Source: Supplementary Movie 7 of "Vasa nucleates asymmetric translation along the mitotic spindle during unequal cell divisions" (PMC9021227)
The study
The authors inject early sea urchin embryos (Strongylocentrotus purpuratus) with mRNA for tagged Vasa, an RNA helicase, and film live cells around the 8-16-cell stage to study how Vasa is distributed within cells through the cell cycle.

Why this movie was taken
It follows Vasa from one chosen part of a cell. Kaede-Vasa fluoresces green until a brief 405 nm laser pulse irreversibly converts it to red. Here part of the cytoplasm was converted during S-phase. Green is unconverted Kaede-Vasa, including newly made protein; red (it appears magenta in the last frame) is converted, pre-existing Kaede-Vasa. Images were taken every 1 min at about 16 °C. The file opens with a 'MERGE' title card, so channels may be shown in successive sections. The description mentions only a 2D projection, but the last frame appears to have the white box outline of a 3D view; the match rests on caption and file order. No clock or scale bar is visible in the frames seen.

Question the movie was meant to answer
Where is the converted Kaede-Vasa over time after conversion in the cytoplasm, and does its distribution or intensity change?

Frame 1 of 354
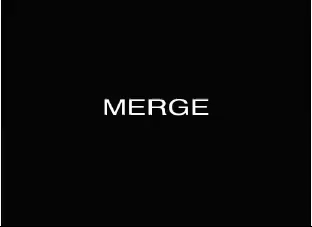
The system is an early sea urchin embryo whose large blastomeres cycle rapidly between S-phase and mitosis, living mostly on maternal stores. Around the 8-16-cell stage, the vegetal blastomeres divide unequally to produce micromeres, whose small-micromere descendants contribute to the germline. Vasa is a DEAD-box RNA helicase that remodels RNA-protein complexes and can promote translation. Earlier work in sea urchins found it enriched in the micromere lineage, but also present in other blastomeres, where it gathers around the nucleus in interphase and on the spindle in mitosis.

Those shifts could come from movement of existing protein, or from local synthesis paired with degradation elsewhere. Photoconversion can help separate these: converted Kaede-Vasa is a fixed cohort made before the pulse, while the injected mRNA can keep supplying unconverted protein. If the cytoplasmic cohort is mobile, it should spread and perhaps join the perinuclear or spindle pool; if tethered, it should stay put. Fading would suggest turnover, although dilution by spreading or photobleaching could also lower the signal.

No cell is visible yet, only the title card for the merged channels, so the embryo's cell-cycle state and the converted region cannot be judged. S-phase conversion is known only from the background.

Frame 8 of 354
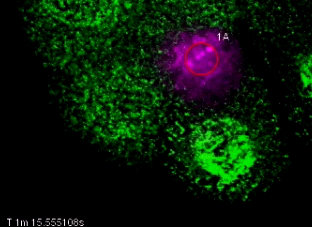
A local cohort of cytoplasmic Vasa has now been converted. Before the pulse, the target holds only sparse, unconverted Vasa. At 33 s converted and unconverted Vasa are mixed there; by 1 min 15 s the converted signal has about doubled, reaches well beyond the circle, and unconverted signal has nearly vanished from it. Spreading alone would dilute the cohort, so more Vasa was probably converted in between, or the 33 s image was taken during the pulse. The wider halo may combine diffusion of mobile Vasa with scattered 405 nm light, and the two cannot yet be separated. Brighter spots within the patch may be Vasa in granules.

Next to the target, unconverted Vasa forms a dense, rounded meshwork with dark gaps. The cytoplasm between it and the target shows no dark boundary, so both may lie in one cell. In the study's companion movie with a microtubule marker, Vasa makes the same rounded meshwork on the mitotic apparatus, so this cell is probably in mitosis. The blastomere to its left carries only a loose Vasa ring, which fits interphase. The pulse therefore landed near cells in different phases, and no membrane marker shows which it hit.

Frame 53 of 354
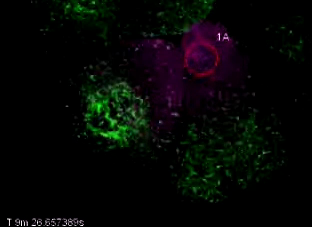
The cell with the dense Vasa pool divides. The pool lengthens by about 2 min 20 s, becomes two lobes by about 3 min, and by 4 min 30 s lies in two separate rounded bodies that are probably daughters; by 9 min Vasa has dispersed through both. Vasa probably loses its spindle anchorage at mitotic exit, though degradation and bleaching could add to the dimming. Unconverted signal also falls several-fold in the left blastomere between about 3 and 6 min, before that cell shows any pool, so a more general loss acts too.

From about 7 min, this left blastomere gathers unconverted Vasa into a bright, gapped meshwork, probably as it enters mitosis later. The pool brightens while signal elsewhere stays low, so bleaching alone cannot explain the pattern.

Converted Vasa fades and becomes more even, and a dark gap divides it into two domains. The gap opens where the left blastomere meets the new daughters, and it appears before the left blastomere's own mitosis, so it more likely marks an existing border between two exposed cells than a fresh division. Mixed signal on the meshwork's facing side hints that some converted Vasa joins it, but overlap in projection could look the same.

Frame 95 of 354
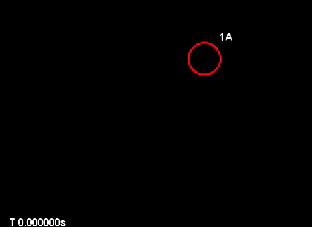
Vasa gathers and disperses on each blastomere's own cell-cycle schedule. The left blastomere's meshwork is densest at about 11-13 min, loosens and lengthens from about 14.5 min, and forms two dimmer clusters at 16 min, probably as its spindle separates. A blastomere at the field's edge builds its own bright, hollow-looking pool from about 11 min, while the earlier daughters stay diffuse and dim.

Converted Vasa declines. It is nearly gone from the domain beside the meshwork by the end and lingers faintly around the target. Turnover could explain this, but so could bleaching and dilution. Small converted specks persist on the meshwork's near side, so some cytoplasmic Vasa may have joined it, though most of that pool is unconverted. Sparse unconverted specks reappear inside the target from about 12 min, and by 16 min they run without a dark gap into the earlier daughters' cytoplasm, suggesting inflow or new synthesis there.

The final blank field is not protein loss: a card announces the single, converted-only channel, the clock returns to zero, and no converted Vasa exists before the pulse.

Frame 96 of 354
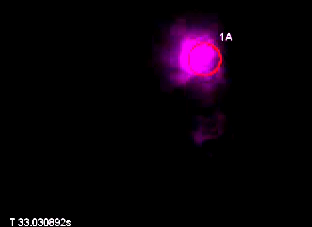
Converted Vasa already forms a concentrated cohort by 33 s, which supports reading the blank zero-time field as the pre-pulse state of this channel. It saturates most of the target and extends well past it on the side toward the left blastomere, but drops off sharply near the opposite edge. No membrane explains that edge: in the merge, unconverted Vasa continues beyond it to the dark cleft further out, so the cohort has probably not yet spread that way, or the pulse fell off-centre. Freely mobile protein could spread this far in about half a minute, but scattered 405 nm light would give a similar halo.

A weak second patch overlaps the inner edge of the neighbouring dense mitotic pool. It is not bleed-through, because that same bright pool leaves no signal in the blank field. If target and pool share one cell, converted Vasa may already be reaching the mitotic apparatus; otherwise stray conversion of this rich pool is likelier, since membranes should block exchange.

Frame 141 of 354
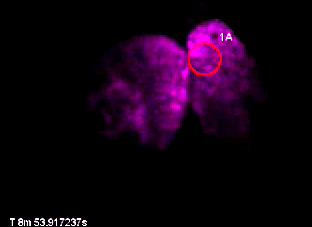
Most converted Vasa is mobile in the cytoplasm. Between 33 s and about 4 min the labelled area more than doubles, reaching cell edges on both sides of the target, while the target itself loses its excess. Scattered 405 nm light cannot explain this later redistribution, so diffusion or cytoplasmic flow probably carries it. Total signal doubles by 1 min 48 s, so further conversion again looks likely, though saturation prevents exact measurement.

The weak patch in the dense mitotic pool strengthens until about 2 min, with gaps like the pool's own, then vanishes by 3.5 min as that pool divides. Converted Vasa may have joined and left this spindle region too, if the pulsed cytoplasm belongs to that cell; stray conversion remains possible.

From about 4.5 min, clefts deepen from both sides, and by 8 min 54 s a sharp boundary separates two rounded, labelled bodies. The near body becomes continuous with the left blastomere, where converted Vasa now appears in a loose, gapped structure. That blastomere had not yet divided, so two exposed neighbours rounding up fit better than daughters sharing the cohort.

Summed converted signal changes little from about 2 to 9 min while its peaks dim, so dilution explains much of the fading, although early saturation could hide some loss.

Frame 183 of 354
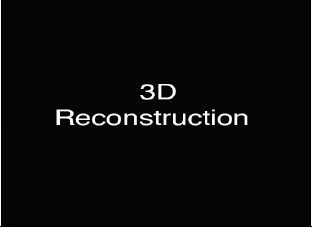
Pre-existing Vasa appears to join the mitotic pool, while the rest of the cohort thins out. Between about 9 and 13 min, converted Vasa in the left blastomere sharpens from a loose structure into a gapped, ring-like meshwork with a dense streak on its inner side. It loosens by 14 min 54 s and stretches into a bar by 16 min, as expected in anaphase. This matches the unconverted pool's timing, so old and new protein probably use the same spindle-region sites. Converted specks lie throughout the meshwork, not only on its near side.

One smooth outline encloses this pool and the labelled cytoplasm beside it, so both probably lie in one cell. Pool signal rises until about 10.5 min and then changes little until about 14 min, while the adjacent cytoplasm falls by about half. That contrast fits recruitment and retention better than even loss. The pre-pulse field argues against much bleed-through.

The target cell also dims, without a comparable pool, and total converted signal falls by about half after 10.5 min, so turnover, bleaching or loss from the imaged volume also acts. The blastomeres shift beneath the target circle, which no longer marks the original cytoplasm. The title card announces a 3D view.

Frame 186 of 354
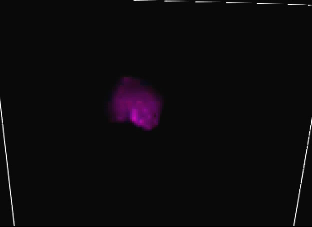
Converted Vasa occupies one compact volume, with no obvious signal elsewhere in the box, so this cohort has not been shared widely through the embryo. That is expected if blastomere membranes confine it to the cell or few cells that were exposed. The cohort is uneven: it is densest in one lobe and fades gradually away from it, and a notch separates that lobe from a dimmer one. The notch may be the dark gap seen in the flat views, lying between daughters or two exposed neighbours, but with no membrane marker this view does not decide which.

The graded fade could be Vasa spreading from the target. However, 405 nm light also converts protein above and below its focus, and deeper signal is blurred and weakened, so a similar gradient could arise without transport. No clock is visible and the viewing angle is unknown, so I cannot place this state in the cell cycle or read its brightness as a change in Vasa level.

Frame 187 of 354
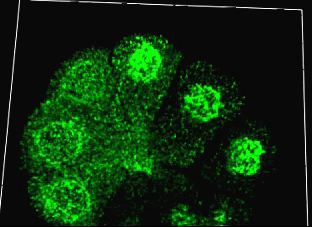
Unconverted Vasa is present in many blastomeres, but each group of cells holds it differently. Three neighbours pack it into dense, gapped masses, while the cytoplasm just around each mass is sparse. That contrast within single cells fits recruitment of cytoplasmic Vasa onto a mitotic apparatus, though local synthesis or loss from the cytoplasm could contribute. On the opposite side, two cells keep more cytoplasmic Vasa and form broader, fainter rings, probably around interphase nuclei; a third is nearly diffuse. Neighbours look alike, so cells of the same embryonic tier may be cycling together, but there is no DNA or tubulin marker to confirm phase. A small Vasa-rich wedge near the embryo's centre joins the rich cytoplasm of the left cells without a dark gap, so it is probably the inner tip of one of these large blastomeres.

The switch from a converted-only volume is a cut between views, not a reversal of conversion. With no clock or visible converted cohort, this may precede the pulse, so it says nothing yet about that cohort's fate.

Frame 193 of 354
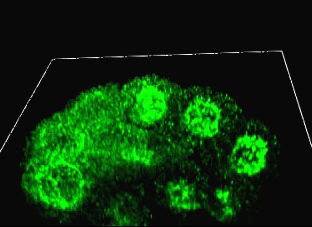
Vasa shows no clear change in distribution here; the volume is being tilted, so the shifts and the brighter cytoplasm on the left come from looking through the embryo at a new angle rather than from new protein. The tilt does show how Vasa is arranged in depth. The three dense pools stay compact and roughly round, and the two outer ones look gapped. A round shape does not argue against mitosis: in the study's companion movie with a microtubule marker, Vasa fills a rounded meshwork between two asters. The lower-left cell has a clearer rim around a sparse centre, supporting a perinuclear shell there.

A dark line emerges beneath the uppermost dense pool. The cytoplasm that seemed continuous with it may therefore belong to another blastomere behind or below, or be a deeper part of the same tall cell seen past its bulging outer end. Smaller Vasa pools at the lower side come further into view; the closely spaced patches could be dividing material or small cells. No converted Vasa is visible, so its fate remains untested here.

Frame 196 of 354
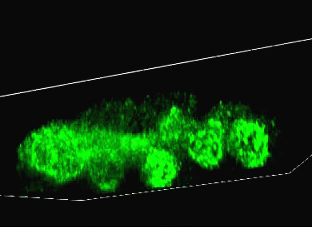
Vasa does not visibly redistribute here; the embryo is simply turned through an edge-on view, so cells that were side by side now overlap and their summed signal looks brighter. The new angle shows that the dense pools are solid, three-dimensional structures: all three stay compact and roughly rounded, with small dark pockets inside. This strengthens the case against a slender spindle, but not against mitosis altogether, because a broad mitotic apparatus with large asters could also look round; packing around a nucleus remains the alternative. The pockets may be chromosomes, vesicles or other structures that exclude Vasa.

Past edge-on, the fullest pool stands clear of the diffuse cytoplasm beside it, supporting separate blastomeres. A wedge-shaped pool now rises above it, probably one of the small pools seen earlier at the lower side, so cells with different Vasa levels are packed closely together. Blur along the imaging depth limits finer shape readings, and no converted cohort is visible to test its fate.

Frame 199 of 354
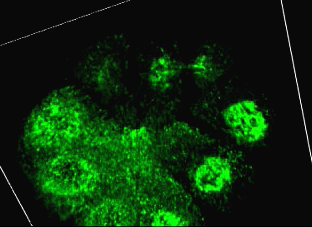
Two of the Vasa-poor cells look like sisters finishing cytokinesis. The embryo is still only being turned, so no new event is seen, but it is now viewed from the opposite face, where their pools separate and a thin Vasa-bearing strand spans the dark gap between them. A leftover spindle midzone or midbody would look like this, with Vasa still on the microtubule bundle while the rest loosens into each daughter's cytoplasm; a companion movie from this study shows just such a Vasa strand between two daughters. There is no tubulin marker here, so chance overlap of dim signal remains possible. The wedge that rose above the dense pools in the edge-on view is more likely one of these daughters.

The other cells appear to be at different stages. The middle left cell, next to the diffuse one, now shows a broad Vasa ring around a sparse centre, supporting an interphase perinuclear shell. The dense pools stay round and gapped, with little Vasa in the cytoplasm around them, as expected if most has been recruited to a mitotic apparatus.

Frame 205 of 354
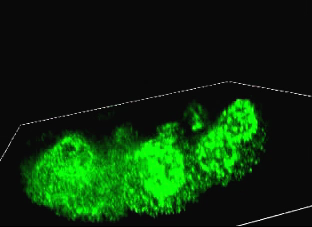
Vasa shows no clear redistribution here; the embryo, still seen from its opposite face, turns past a face-on view and then tilts steeply, so the late brightening of the pools is mostly signal summed along a deeper line of sight rather than new protein.

The two ringed left blastomeres keep their Vasa rings around sparser centres from this side too. The rings are therefore shells in depth, not chance patterns in one projection, which supports interphase with Vasa around the nucleus. The diffuse blastomere beyond them slips out of clear view. The dense pools look different: Vasa forms thick strands through their interior as well as at the rim. Such an interior would fit a broad mitotic apparatus or nuclear envelope breakdown, but Vasa lying above and below an intact nucleus could look the same, and there is no DNA marker to decide.

The strand between the two Vasa-poor cells fades after a slight turn while both pools persist, so my sister-cell reading is weaker: it may be a thin midbody lost from view or chance overlap. Converted Vasa is not visible, so its fate remains untested here.

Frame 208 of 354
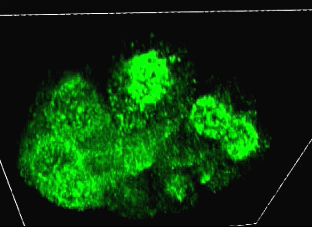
Vasa shows no clear redistribution here. The embryo swings through edge-on and back toward face-on, and the central pool looks less solid and bright once its depth no longer adds up along the view, as expected from a change of angle rather than protein loss.

The single dense pool stands clear within a halo of sparse, speckled cytoplasm, which fits Vasa gathering at the cell's centre, around the nucleus or a broad mitotic apparatus. The other two dense pools separate into rounded, gapped bodies that still touch. They could belong to neighbouring cells or to one dividing cell, since no membrane marker shows a boundary between them.

No convincing strand returns between the two Vasa-poor pools, further weakening my sister-cell reading. Edge-on, the signal ends along a nearly flat lower face, so the imaged stack probably cuts through some blastomeres, and their total Vasa cannot be compared. Converted Vasa is still not visible.

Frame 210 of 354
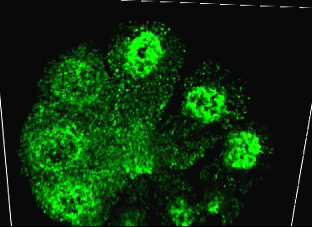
The embryo has only been turned back to nearly face-on, so Vasa shows no clear redistribution; the dimming reflects a shorter line of sight. The useful result is cell identity: the two dense pools that touched in the last view now stand apart across a dark gap, each with its own sparse, speckled cytoplasm. They therefore most likely belong to separate blastomeres, which makes my alternative of one undivided cell unlikely, though recent sisters remain possible.

The uppermost pool now reveals a small, distinct dark pocket enclosed by thick Vasa-rich material. It is smaller than the sparse centres ringed by Vasa in the cells on the left. It could hold condensed chromosomes within a mitotic apparatus, or be a nucleus partly hidden by Vasa above and below. All three left cells now show broad, loose rings, favouring interphase there and a different cell-cycle stage from the dense-pool cells. Converted Vasa is still not visible.

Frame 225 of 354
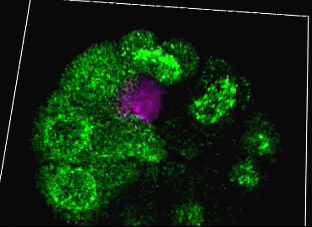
The dense Vasa pools now prove to be mitotic: time is running, and each is divided or reshaped in turn. The outermost pool stretches, splits in two and dims as its halves move apart. The uppermost becomes two lobes, then a furrow cuts in from the cell's outer side while a Vasa arc still links the forming daughters, probably along the spindle midzone. The middle pool is only elongating. Vasa thus seems to segregate with the spindle and then disperse. The lower two left cells keep their rings, so they remain in interphase.

Converted Vasa first appears as a small, mixed spot in cytoplasm just inside the uppermost pool, close to the border with the upper-left blastomere. It rapidly fills a rounded region, then dims and evens out. Growth with rising signal implies continued conversion plus spreading; later dimming could be dilution, turnover or bleaching. No dark boundary separated the spot from the uppermost pool beforehand, so the pulse may have struck that dividing cell's inner cytoplasm. As the cell divides, converted Vasa stays below the pool and little is visible within it. This could mean weak exchange during division, or a cell border hidden in depth.

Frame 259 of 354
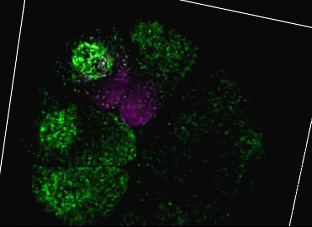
Mitosis passes from one set of blastomeres to the next, and Vasa gathers and disperses with it. The uppermost cell's arc and the middle pool each resolve into two masses, which then loosen into dim cytoplasm, as expected if spindle anchorage is lost at mitotic exit. Only afterwards does the upper-left blastomere build a dense, gapped meshwork while its surrounding cytoplasm empties, which favours recruitment over bleaching. The cell below it loses its ring and starts packing Vasa more compactly, while the lower-left ring merely becomes diffuse, so these two probably lag behind.

Converted Vasa spreads toward the upper-left blastomere, then a cleft splits it into two dimming domains. That cleft continues the dark border between the upper-left blastomere and the uppermost cell's daughters, and forms while the upper-left cell is only entering mitosis. The pulse therefore probably labelled two neighbours across their border, rather than one cell that then divided. The near domain looks like the upper-left blastomere's own cytoplasm, and mixed specks on the meshwork's near side suggest that a little old Vasa joins the pool, though overlap remains possible. The other domain, just inside the uppermost daughters, forms no pool.

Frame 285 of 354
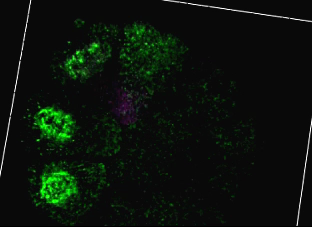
The mitotic wave now reaches the remaining left blastomeres in sequence, supporting my reading that they lagged behind. The cell below the upper-left one condenses its Vasa first, into a gapped mass that lengthens slightly; the lower-left cell follows, turning from diffuse to compact. The cytoplasm around both pools thins as they brighten, favouring recruitment, though local synthesis could add to it. The upper-left meshwork stays dense for most of the interval, then abruptly stretches and dims, probably as anaphase begins and Vasa loosens from the spindle.

Converted Vasa nearly disappears from the domain beside the meshwork, while the other one shrinks and fades without forming a dense pool. Mixed specks remain on the meshwork's near side but do not visibly increase, so recruitment probably explains only part of the loss. Turnover or bleaching of the converted form likely contributes. Unconverted and mixed specks reappear on the other domain's side facing the uppermost cell's daughters, and no dark gap separates the two. That fits inflow of daughter-cell Vasa into shared cytoplasm, or new synthesis, and suggests this domain may belong to one of those daughters, although overlap in depth could look similar.

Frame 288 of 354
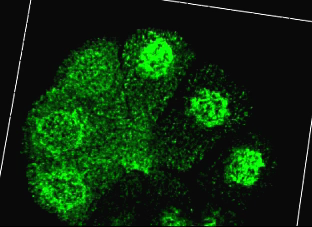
The embryo has not gone backward: its cells hold steady for the last moments, then the series restarts before the pulse, so the sudden return of three dense mitotic pools and the absence of converted Vasa are not new events.

Setting the end beside the start shows how the two sets of cells swap states. The left blastomeres begin with Vasa rings and rich cytoplasm, and end with dense pools in emptied cytoplasm. The cells opposite begin with mitotic pools. The uppermost leaves daughters with moderate diffuse Vasa, but the other two leave only sparse specks. Summed over the volume, unconverted signal ends at only about a quarter of its starting level, so dispersal within the cells cannot be the whole story. Degradation after mitosis, bleaching, weak diffuse signal below the display threshold or material leaving the imaged volume could each contribute. In the study's companion movie with a microtubule marker, Vasa likewise vanishes from daughters by the end of cytokinesis and returns in the next cycle, which bleaching alone would not do.

Before the pulse, the region later converted appears to be cytoplasm without a dense pool, consistent with cytoplasmic targeting.

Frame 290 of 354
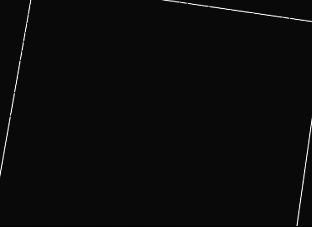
Before the pulse, the embryo appears to hold no detectable converted Vasa. The three dense mitotic pools and the Vasa rings are steady until all signal vanishes at once from an unchanged viewing box. Real loss of Vasa could not clear every blastomere simultaneously, so this is most likely the converted-only channel, shown in 3D and starting from the same pre-pulse state.

If so, the blank volume is a useful control. Even the brightest unconverted pools leave no visible trace in this channel, so neither bleed-through nor stray conversion during ordinary imaging is large. That strengthens the view that the converted signal in the left blastomere's meshwork was pre-existing Vasa joining the mitotic pool. It does not show how that protein got there: the pulse may have exposed part of that cell, and a display threshold could still hide weak signal. The cohort's movement and fading remain to be tested in this view.

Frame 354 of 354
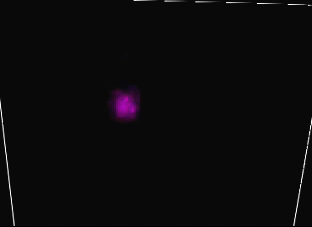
In this embryo, pre-existing cytoplasmic Vasa spreads, then partly gathers at the left blastomere's mitotic pool while most of the cohort fades. After the blank pre-pulse volume, converted Vasa fills one broad, granular mass, which a cleft then divides. Beyond the near domain, converted Vasa sharpens from faint arcs into a bent streak, then a broken ring of specks, as the near domain almost empties; the ring itself fades last. That local gain during general dimming points to recruitment rather than bleaching alone. The other domain stays diffuse and fades without a comparable pool, so dilution, turnover or bleaching must also act.

The signal then disappears all at once and the last compact, bright spot is the series restarting just after the pulse, not recovered Vasa. At this same angle the spot lies near the later cleft. In the merged view that cleft continues an existing border between blastomeres, and the cell with the converted ring had not yet divided when it formed. The pulse most likely straddled two neighbours, although cell drift keeps this uncertain. Without membrane markers or bleaching controls, neither the recruitment route nor degradation is proven.

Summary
Early sea urchin blastomeres repeatedly gather Vasa during mitosis and lose it from the pool afterwards, on staggered schedules. Dense pools stretch, split and loosen in one set of cells within about 9 min. The left blastomere, ringed by perinuclear-like Vasa at first, then builds a gapped meshwork from about 7 min, densest at 11-13 min and stretching by 16 min; its lower neighbours follow. These phases are inferred from Vasa's shape, without DNA, tubulin or membrane markers, but a companion movie with a microtubule marker shows the same rounded meshwork on the mitotic apparatus.

Within this cycle, the converted cytoplasmic cohort was absent before the pulse, concentrated at 33 s and spread through nearby cytoplasm by about 4 min. A cleft separated two labelled domains by 8 min 54 s. It continues a border between blastomeres and precedes the left cell's division, so the pulse probably labelled two neighbours. Some converted Vasa then sharpened into the left blastomere's meshwork while the cohort dimmed overall. Vasa is therefore mobile and probably recruited to the mitotic apparatus. The 2D and 3D sections apparently replay one time course, so they are not independent repeats.

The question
Converted Vasa does not stay at its target: it spreads through the cytoplasm, a minority appears to gather at the left blastomere's mitotic pool, and most fades. The movie answers the question partly. Spreading and fading are clear in the converted-only sections (frames 96-182 and 291-351). Total signal changes little between about 2 and 9 min, when dilution lowers the peaks, and falls by about half from 10.5 to 16 min. Recruitment is best supported at about 9-14 min (frames 141-174): pool signal rises, then holds while the adjacent cytoplasm falls by about half. A weak converted patch on the first dense pool, gone by 3.5 min as that pool divides, may be a second case or stray conversion. The compact signal in frame 354 is a restart, not recovery. Late fading cannot be assigned to degradation rather than bleaching or loss from the imaged volume.

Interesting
First, mitosis passes between groups of blastomeres, with Vasa gathering in each in turn (frames 225-285). This could reflect different cell-cycle timing in embryonic tiers, or delay from injection or light exposure. I am fairly sure of the order, not the cause; histone and membrane markers in unconverted embryos would test it.

Second, a Vasa arc links the forming daughters of the uppermost cell (frame 225), and a companion movie shows a Vasa strand between two other daughters. Vasa may stay on the spindle midzone, perhaps supporting local translation; it is reported to act in translation on the spindle [PMC12925329]. I am moderately sure of the arc, but unsure of its exact location or role; tubulin co-imaging and brief microtubule disruption would test both.

Third, unconverted Vasa ends at about a quarter of its starting level in the imaged volume, and two early dense pools leave only sparse specks (frame 288). Vasa may be degraded after mitosis. In a companion movie its signal vanishes by the end of cytokinesis and returns in the next cycle, which bleaching alone would not do. My confidence here is still low, because bleaching, thresholded display or loss from the volume could explain it; proteasome inhibition and bleaching controls would help.

